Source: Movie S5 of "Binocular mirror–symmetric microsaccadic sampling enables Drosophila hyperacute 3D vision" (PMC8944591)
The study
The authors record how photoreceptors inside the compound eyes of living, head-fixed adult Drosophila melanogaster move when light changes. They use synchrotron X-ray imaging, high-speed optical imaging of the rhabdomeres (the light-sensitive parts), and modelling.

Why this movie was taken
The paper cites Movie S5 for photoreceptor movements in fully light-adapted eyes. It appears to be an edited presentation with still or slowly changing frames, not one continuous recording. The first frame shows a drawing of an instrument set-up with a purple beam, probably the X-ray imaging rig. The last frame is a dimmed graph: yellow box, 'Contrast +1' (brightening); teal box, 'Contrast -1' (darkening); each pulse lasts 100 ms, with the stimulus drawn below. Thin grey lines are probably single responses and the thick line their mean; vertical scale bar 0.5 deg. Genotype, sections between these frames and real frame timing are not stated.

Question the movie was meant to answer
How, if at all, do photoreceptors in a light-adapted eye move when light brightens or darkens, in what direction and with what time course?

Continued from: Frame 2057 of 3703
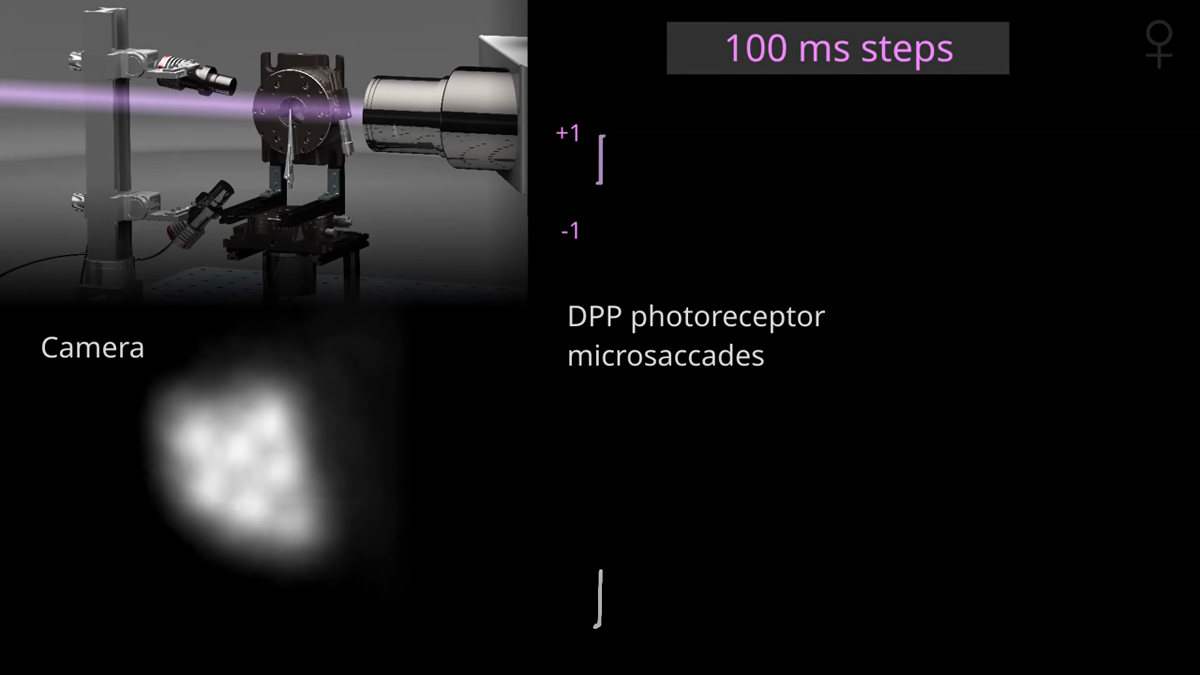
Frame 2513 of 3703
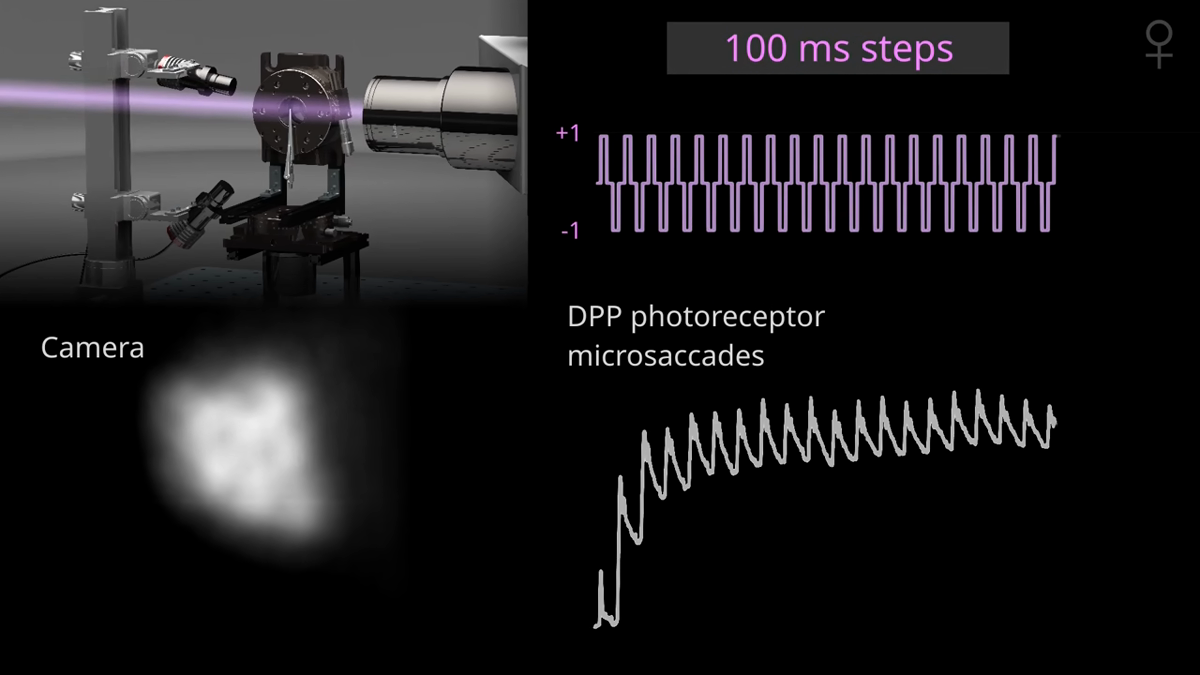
The photoreceptors twitch mainly when the dark pulse ends, not when light rises to +1. After the opening +1 step, they recoil almost to baseline before the first darkening, which adds no clear reverse movement. The return from -1 to mid-level then triggers a jump about 2.5 times as large. In later cycles each sharp rise again starts at that return; the next +1 step adds at most a small shoulder while the cells sag, and the sag continues through the dark pulse.

The two upward steps are equal in absolute light but not in relative contrast. Darkness probably also lets microvilli recover, whereas the +1 step arrives while cells are adapted and contracted. The mean climbs over roughly four cycles, then nearly levels off as smaller twitches approach balance with recoil; retinal muscle could contribute.

Correction: I underrated dark recovery or relative contrast, and the opening recoil was faster than I predicted.

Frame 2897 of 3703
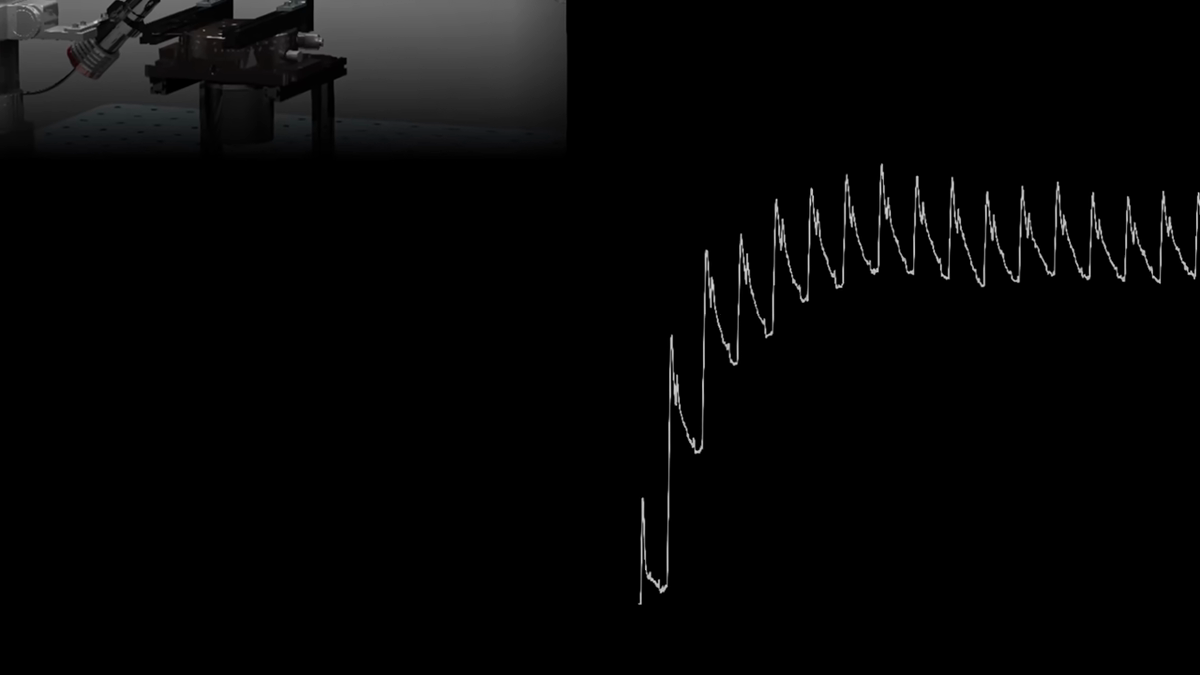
The photoreceptors keep twitching through all 25 or so cycles, though more weakly toward the end, and the finished trace can now be scaled. The opening +1 twitch is about 0.7 degrees and the first twitch after darkness about 1.8 degrees (0.5 µm). Mid-run twitches are about 0.6-0.8 degrees and the last several about 0.5, riding on a shift of roughly 2.5 degrees. Recovery between pulses, probably including PIP2 resynthesis and microvillar re-expansion, is evidently enough to sustain this rhythm at reduced size.

The mean sags only about 0.25 degrees after roughly 6 s, far less than the 1.4-degree fall late in the step sweep. Loss of mechanical drive at fast flicker could therefore explain much of that fall, with a smaller slow drift or muscle effect underneath.

The enlarged trace now moving in appears to be another response or average, because its peaks are highest by the eighth cycle. If its timing matches, the rise takes about 50 ms, and a brief secondary bump roughly 100 ms after onset fits the +1 step. No dark pulse produces a distinct reverse twitch, which favours passive relaxation.

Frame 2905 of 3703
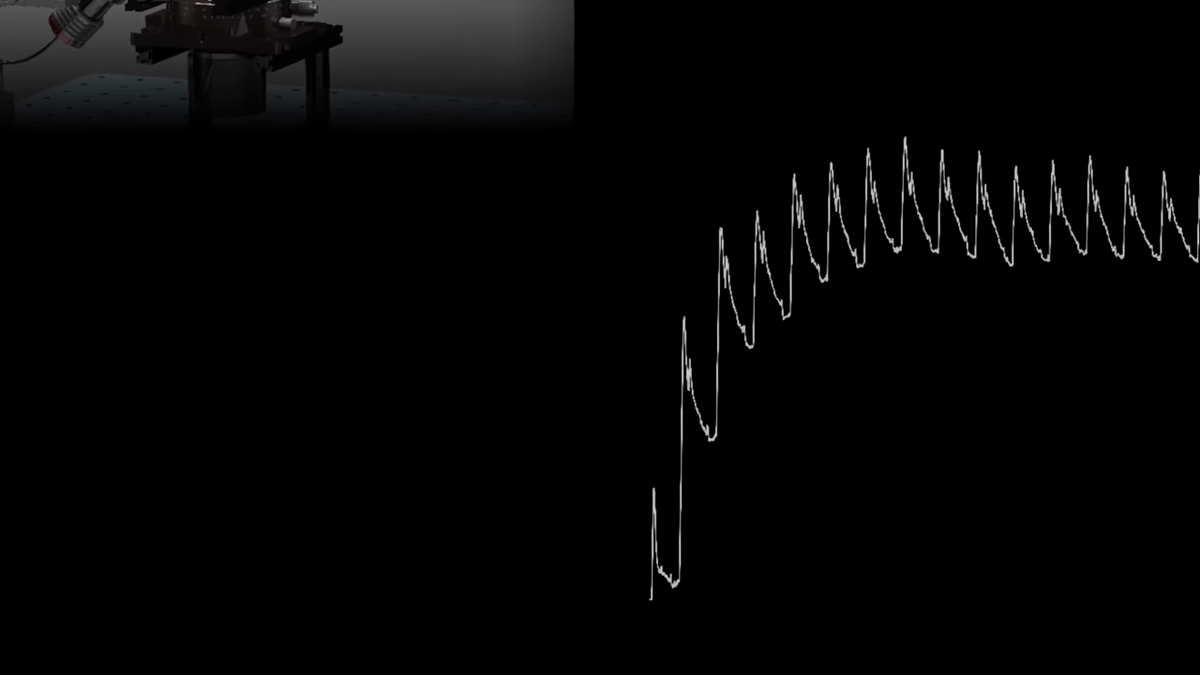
The photoreceptors make no new movement here: the same finished response is being slid and enlarged, which shows its phases more clearly. After each fast contraction the cells recoil steeply, then more slowly. The sag ends in a tiny upward blip, an abrupt drop of roughly a tenth of the later twitches, and a short, nearly flat floor before the next contraction. If each cycle lasts about 400 ms, that floor fills most of the 100 ms before the next rise, where the dark pulse should lie. Darkening may therefore release a little residual contraction quickly. The level floor, far above the starting position in later cycles, suggests the fast recoil is then nearly spent while a slower shift holds the offset.

The blip and the secondary bump rise faster than the main twitch, so brightness changes disturbing the tracking could also produce them.

Correction: I said no dark pulse gives a distinct reverse movement and that the sag continues through it; a small, brief step down now seems likely, though passive release still fits.

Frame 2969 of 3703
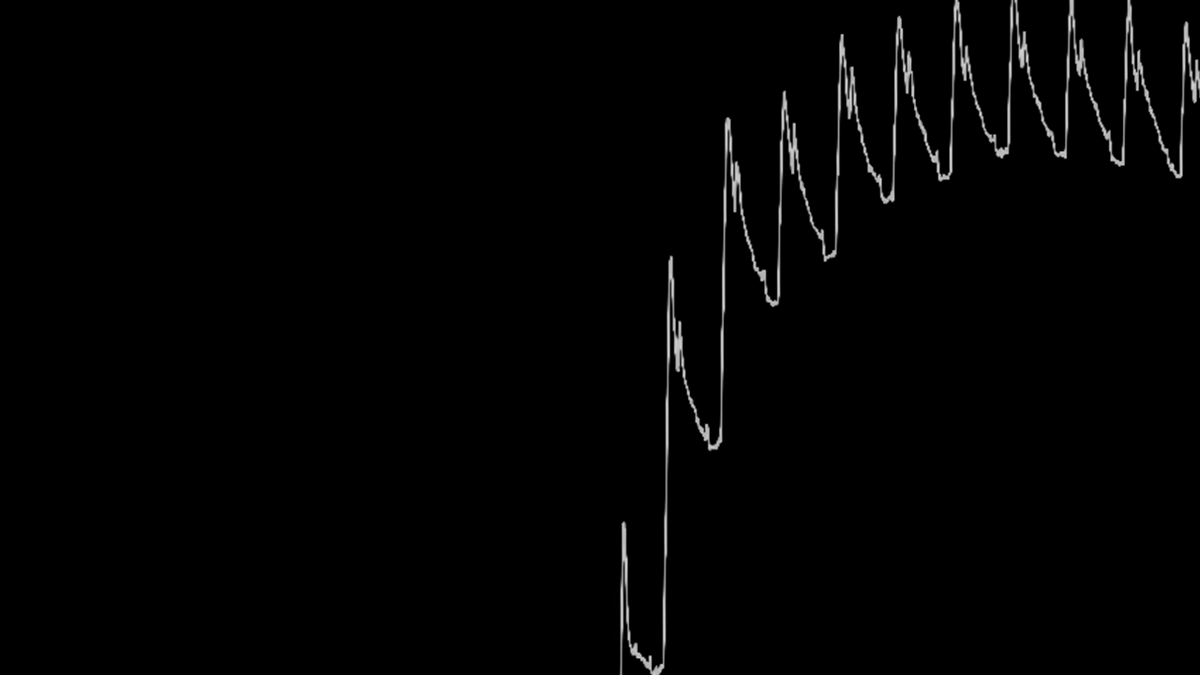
The photoreceptors make no new movement here, since the same finished response is only enlarged, but it now shows how the climb ends. After the opening twitch, each recoil is nearly constant from cycle to cycle, while the contractions shrink from more than twice that size to about equal it by the eighth peak. A passive spring with a fixed resting point should pull back harder as the cells are held farther away. The resting point itself therefore probably shifts, through a slow change within the photoreceptors or through retinal muscle. Light adaptation could also be cutting the contractions.

The opening twitch loses most of its height in roughly 60 ms, so fast recoil probably begins while the light is still at +1. The first interval between contractions is about four fifths of later ones, roughly the 300 versus 400 ms expected if only the opening twitch starts with +1.

Correction: the balance I described earlier comes mainly from shrinking contraction, and passive recoil to a fixed position is now a weaker explanation.

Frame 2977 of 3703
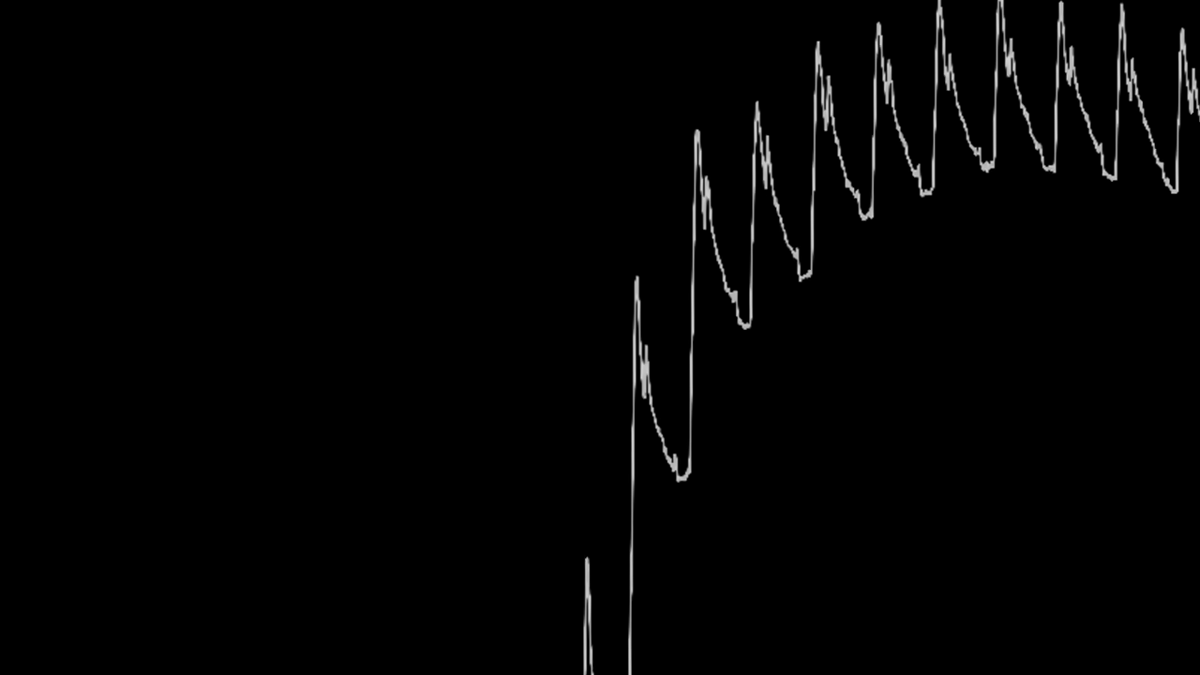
The photoreceptors make no new movement here, because the same finished response is only slid and enlarged, but the timing of their recoil is now clearer. If each cycle lasts 400 ms, about half of each recoil occurs within roughly 50 ms of the peak. It precedes the secondary bump at about 100 ms, so it probably falls within steady mid-level light, before the +1 step. Neither darkening nor the +1 step is therefore needed to start the release, which fits rapid adaptation of PIP2 cleavage plus elastic recoil.

The bump shrinks only by about a quarter while the main contraction falls by more than half. A smaller version of the same twitch should have shrunk in proportion, so the bump is either a separately adapting response to +1 or a tracking disturbance from the brightness change.

Correction: the recoils are less constant than I said, easing by about 15% and then partly recovering. By the last visible cycles they slightly exceed the contractions, so the mean starts to slip back.

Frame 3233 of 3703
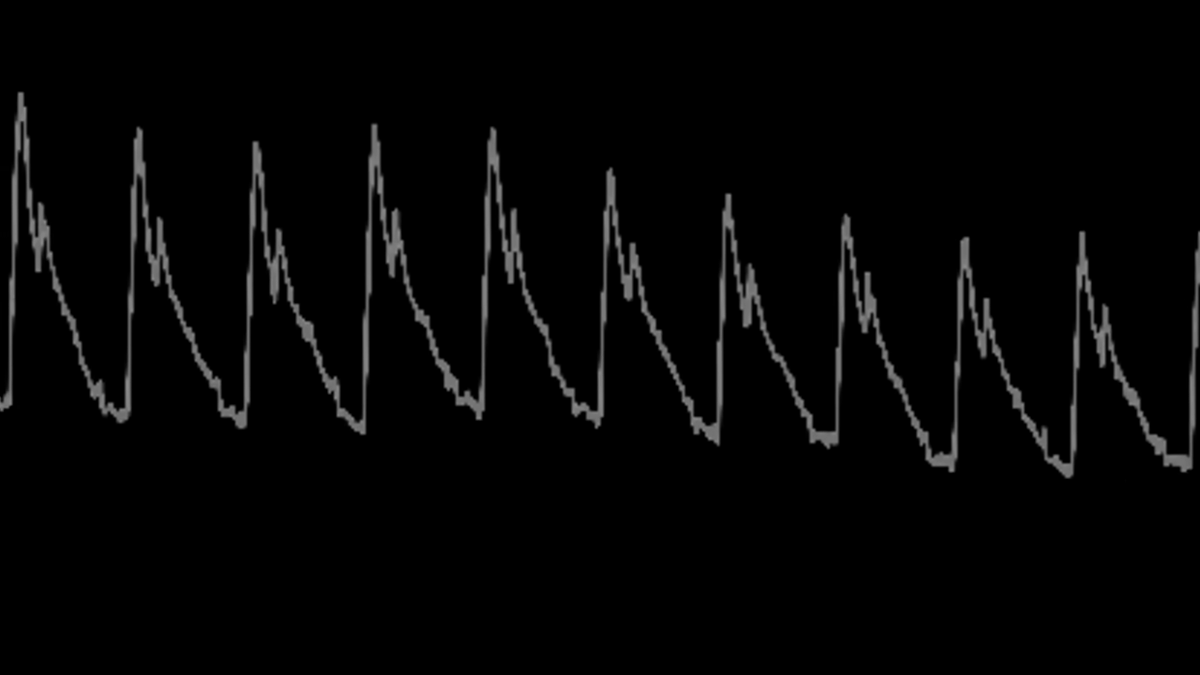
The photoreceptors make no new movement here: the same finished response is panned to its later cycles and starts to fade. Those cycles show contraction gradually weakening while its timing holds. Every cycle keeps a steep rise, fast release, secondary bump and slow sag. From the eighth to about the seventeenth twitch, the peaks come down while the troughs stay roughly level, so the cells are contracting less rather than simply being displaced. Over the last five or so visible cycles the troughs sink too, though less than the peaks, suggesting that the slow offset is also unwinding. After the eighth, twitches shrink by about a third in all. Deepening light adaptation or incomplete PIP2 recovery could weaken the twitch; retinal muscle or drift could carry the offset.

The bump eases only slightly, still less than the main contraction. The dark-phase step becomes less distinct, and the sag often runs on to the next rise, again favouring passive release.

Correction: the flat floor I described earlier is not consistent across cycles.

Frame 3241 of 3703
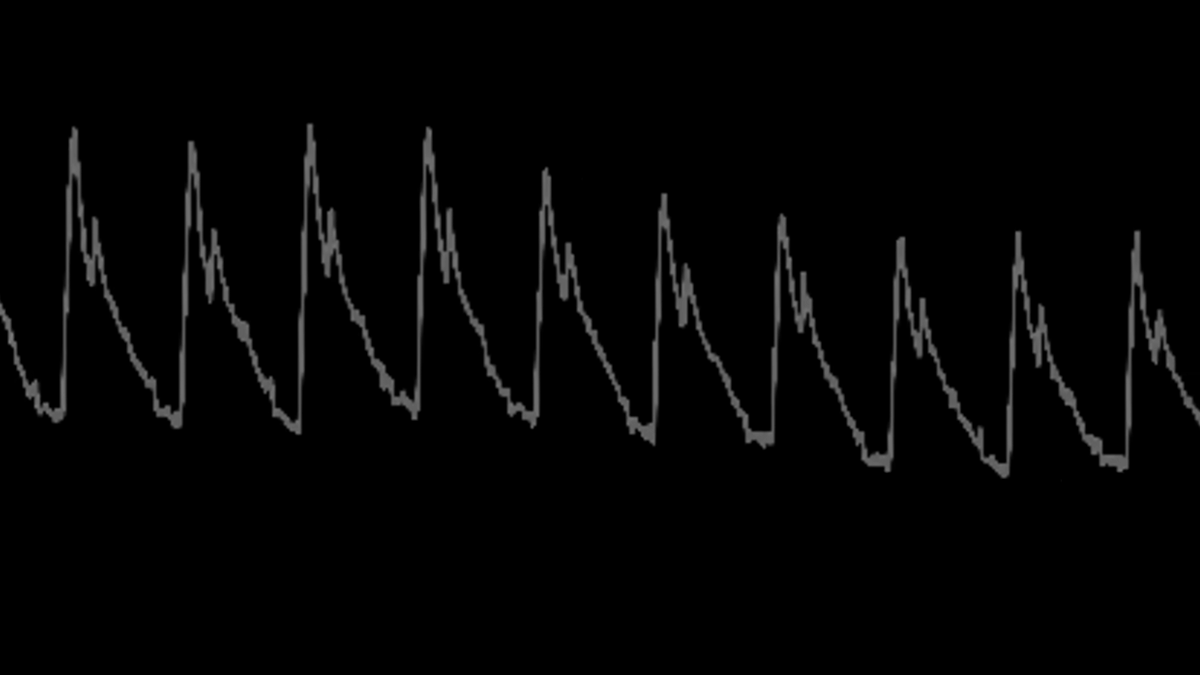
The photoreceptors make no new movement here: the same finished response is panned by about one cycle and dimmed further. The extra cycle shows the weakening of their contractions levelling off. The first four visible twitches are nearly equal, the next three fall by about a fifth, and the last three hold steady, with peaks and troughs also staying nearly level. PIP2 being progressively depleted would predict continued shrinkage, so this stretch fits better with microvillar activation and recovery reaching a new, lower balance under light adaptation. A change in the fly's state or head position could also lower the response, since the step down is brief.

Every twitch still starts steeply and begins to release before the secondary bump.

Correction: "gradually weakening" was too smooth, and over these cycles the bump falls by very roughly 15%, close enough to the main contraction's fall that my case for separate adaptation is weaker.

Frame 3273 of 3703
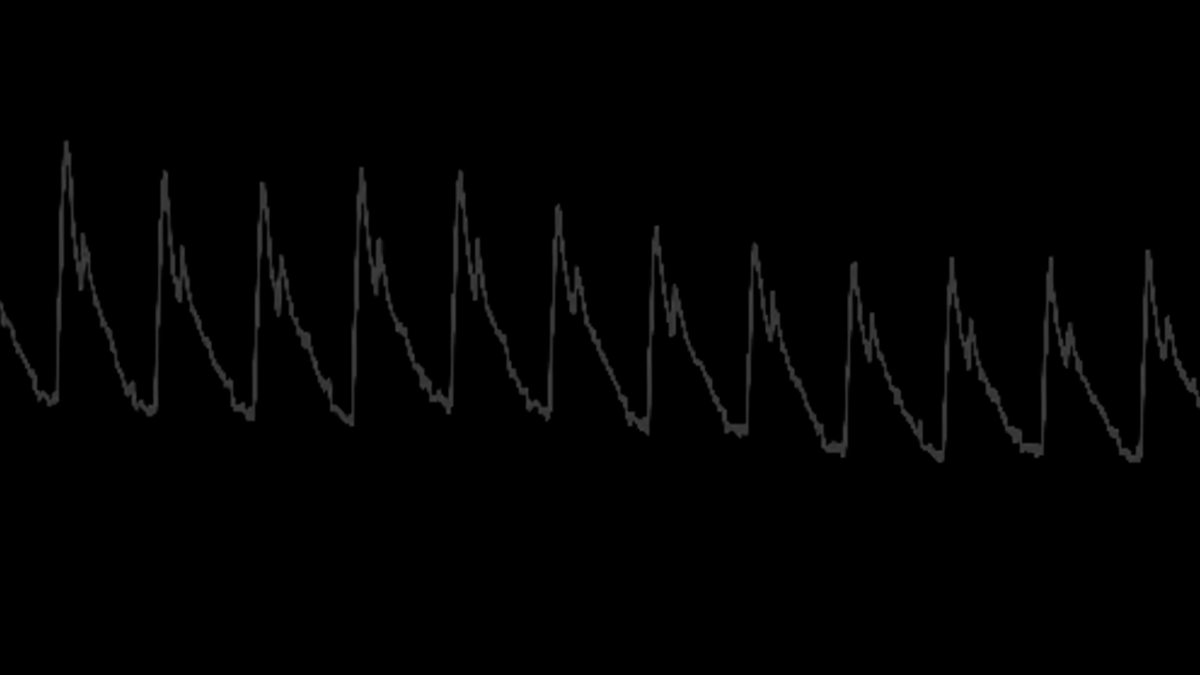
The photoreceptors make no new movement here: the same finished response is shown slightly smaller and dimmer, with about one cycle added at each end. The newest twitch strengthens the case for a plateau. After contraction fell by about a fifth, it stopped shrinking, and the last twitch is roughly 10% larger than the smallest, though that gain is within the scatter of the earlier cycles. Each cycle therefore probably restores enough PIP2 and microvillar length to support the next twitch, even in a light-adapted eye.

The step down also has two parts. Over about four cycles, or about 1.6 s if each lasts 400 ms, slightly more than half of the drop in peak position comes from weaker contraction and the rest from sinking troughs. Both then level off at about the same time, which hints at one shared cause, such as deeper adaptation or a change in retinal muscle tone or head position.

Correction: I treated weaker twitches and the unwinding offset as probably separate, but their similar timing makes a shared cause plausible.

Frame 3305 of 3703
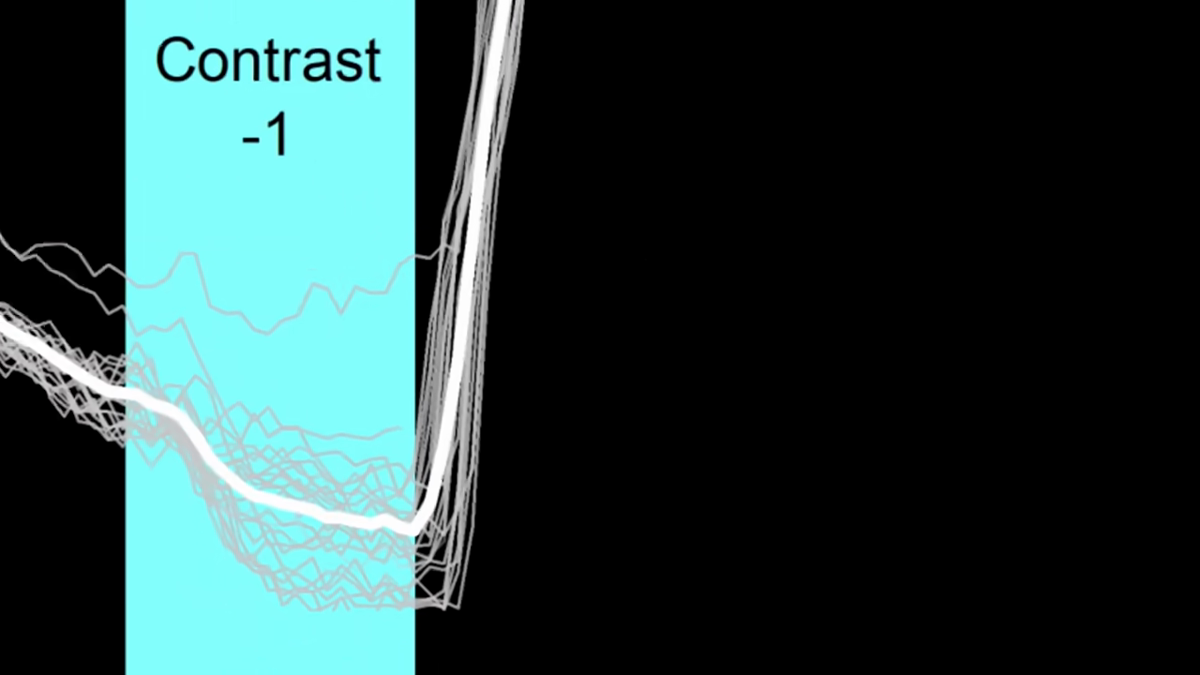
Darkening makes the photoreceptors release faster, but their stronger response is still the twitch when light returns. The new plot overlays what are probably the single cycles of the pulse test. The cells are already sagging when the dark pulse begins. About 20 ms later most of them fall nearly twice as fast for about 25-30 ms, then almost settle. This delay suits phototransduction running down: PIP2 cleavage stops, and elastic recoil with PIP2 resynthesis probably lets the microvilli re-lengthen. So steady mid-level light was probably still holding some contraction. A fall that slows to a floor looks passive rather than driven.

When the light returns, the mean turns almost at once, and single responses within about 15 ms. Contraction then runs several times faster than the dark release. One response barely falls; possibly it is the first dark pulse, when the cells had little contraction to lose.

Correction: I called the dark step inconsistent and possibly a tracking disturbance, but its delay and recurrence across most responses favour real movement.

